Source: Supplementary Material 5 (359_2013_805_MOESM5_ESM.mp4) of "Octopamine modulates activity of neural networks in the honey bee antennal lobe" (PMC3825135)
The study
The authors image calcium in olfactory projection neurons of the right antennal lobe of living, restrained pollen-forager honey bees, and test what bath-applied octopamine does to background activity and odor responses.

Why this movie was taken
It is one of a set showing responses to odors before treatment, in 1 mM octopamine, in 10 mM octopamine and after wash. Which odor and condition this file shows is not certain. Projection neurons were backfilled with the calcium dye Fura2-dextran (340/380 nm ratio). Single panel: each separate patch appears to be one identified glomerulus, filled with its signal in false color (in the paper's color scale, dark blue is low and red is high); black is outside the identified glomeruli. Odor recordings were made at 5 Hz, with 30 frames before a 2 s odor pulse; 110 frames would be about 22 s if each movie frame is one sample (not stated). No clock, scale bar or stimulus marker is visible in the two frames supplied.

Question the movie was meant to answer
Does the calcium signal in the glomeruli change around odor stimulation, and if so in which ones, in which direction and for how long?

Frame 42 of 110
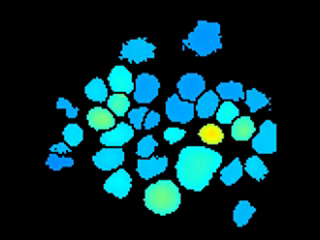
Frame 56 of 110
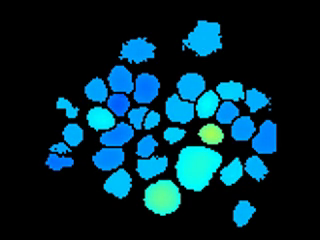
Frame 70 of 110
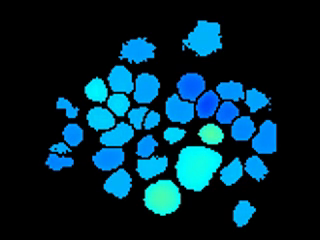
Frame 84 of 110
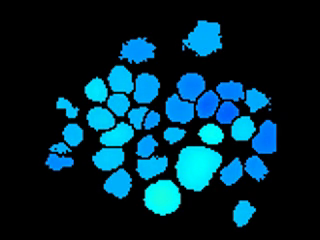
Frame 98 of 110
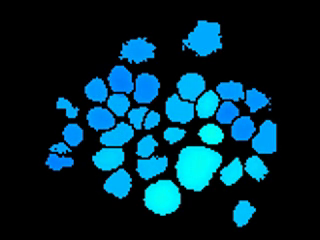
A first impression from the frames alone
After-responses with different decay: the largest glomerulus holds a near-constant raised level while the other two fade. Seen: all three stay above their pre-odor level after the caption ends. The round and small ones decline, but the largest looks almost the same at frames 47, 75 and 109. Known: passive dye-reported calcium clearance should give a decline, and bee projection neurons can show activity after odor. Inference: a lasting step suggests maintained firing, a persistent change in local drive, or a baseline shift triggered by the odor. Lingering odor alone should taper in all three unless the largest is saturated by its input.

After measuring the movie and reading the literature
One bee glomerulus fades slowly after nonanol
After a two-second puff of 1-nonanol, the largest odor-processing unit seen in this bee's antennal lobe keeps a raised calcium signal for at least 13 seconds while two other strongly responding units fade faster, which the source paper already plots and describes.

No air-only trial, odor measurement, spike or receptor recording is available, so the cause of this effect cannot be settled. Everything below appears to come from one bee, with one movie per condition.

The first reader saw the largest glomerulus hold a raised level after 1-nonanol while a round one and a small one faded. In this movie (10 mM octopamine) that is right. With colors turned back into numbers, the largest went from +18 to +15, the round one from +35 to +15.5 and the small one from +78 to +15. From frames 42-56 to 95-109 they kept 90%, 49% and 23%. The hold is not perfect, and all three finish level.

It is not an obvious artefact. Other glomeruli end near baseline, the scale is not saturated, no frames repeat, the patch is uniform, and light from the two neighbors cannot give a flat trace.

The largest patch fades more slowly than those two in 4 of 4 nonanol movies, including before treatment. It is near-constant in only 2 of 4, and one of these drifts upward after about frame 86. It tapers before treatment and after wash, so it is not a permanent step. It is also not uniquely slow: among all raised patches it ranks first in two nonanol movies, second in one and fourth in one, with its right-hand neighbor holding as well or better in two. With 2-heptanone there is no hold in 2 of 2 movies, although the patch rises strongly in one of them. So valve opening, or calcium removal that is always slow there, is unlikely.

The best reading is a prolonged projection-neuron calcium response to nonanol. Lingering odor, slow receptors and network drive all remain possible. Of the reader's ideas, maintained activity is untested and a general baseline shift is unlikely.

The source paper already has the result. Fig. 1d plots A17 and A33 after nonanol, A17 staying high to 16 s while A33 returns near zero. The pre-treatment traces match it, which identifies the largest patch as A17 and the round one as A33 (inference). The text describes slow and fast decays, and Fig. S1a shows long-lasting rows in all four conditions, including this one. A later bee study reports prolonged post-odor activity as common, and flies show it too.

What is left is a hint: A17's tail is flat in both octopamine movies and tapers in both others. One bee, smaller responses and repeated stimulation leave this untested. The finding is real, ordinary and already plotted.

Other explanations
1. Lingering 1-nonanol or slow receptor deactivation, with A17 the more sensitive channel (about 40-50%, as a source of the prolonged response, inside the main explanation). For: seen with nonanol, not 2-heptanone; nonanol is less volatile (established knowledge). Against: the A17 response at 10 mM is small, so calcium saturation does not explain flatness; receptor saturation is untested.
2. Sustained firing from network drive or reduced inhibition (30-35%). For: bee projection neurons show prolonged excitation after odor. Against: no direct evidence here.
3. Slow clearance or dye buffering in A17 (about 10%). Against: fast return to 2-heptanone in 2 of 2 movies. Clearance could still depend on load.
4. Drift, bleaching or movement (about 5%). For: MOESM6 drifts up in many patches after about frame 86; pre and 2-heptanone movies sag by about 5 units. Against: the main movie's other patches stay near 0, the rise is time-locked, and 4 of 4 nonanol movies agree before the drift.
5. Scattered light (under 5% for A17). Against: the two bright neighbors fade while A17 does not; quadrants uniform. Scatter from A17 may instead explain slow decay in patch 29; untested.
6. Octopamine creates the hold (about 10%). Against: slow A17 decay is present before treatment.

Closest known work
Nearest: PMC3825135 (source, opened). Same odor and glomeruli, apparently the same bee; plots A17 against A33 and all four conditions. Left over: fitted decay times and the count over movies, which add numbers and no new biology.
PMC11377060 (eLife 2024, opened by passages): bee projection neurons; almost half of responses are prolonged or change direction after odor, including prolonged excitation (group 6). Same kind; differs in imaging method and no octopamine.
PMC5960692 (Drosophila 2018, opened by passages): prolonged post-odor calcium in receptor axons, projection neurons and Kenyon cells. Another species; a receptor origin is possible.
PMC8967009 and PMC10299490: search results only, not opened or compared.

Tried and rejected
Rejected: global drift in the main movie, scale saturation, scatter from the two bright neighbors, a partial-patch effect, repeated frames; a valve step (no hold with 2-heptanone, 2 of 2); a permanent step (taper in 2 of 4 nonanol movies); octopamine as the cause (slow decay present before it). Dropped after checking: 'A17 is the slowest of all patches' (first in only 2 of 4 at f71-86). MOESM6 after about frame 86 not used: many patches rise together, and A17 then ranks only fourth of 10; in the late wash window it ranks seventh of 25. A fit with free offset could not be constrained for A17.

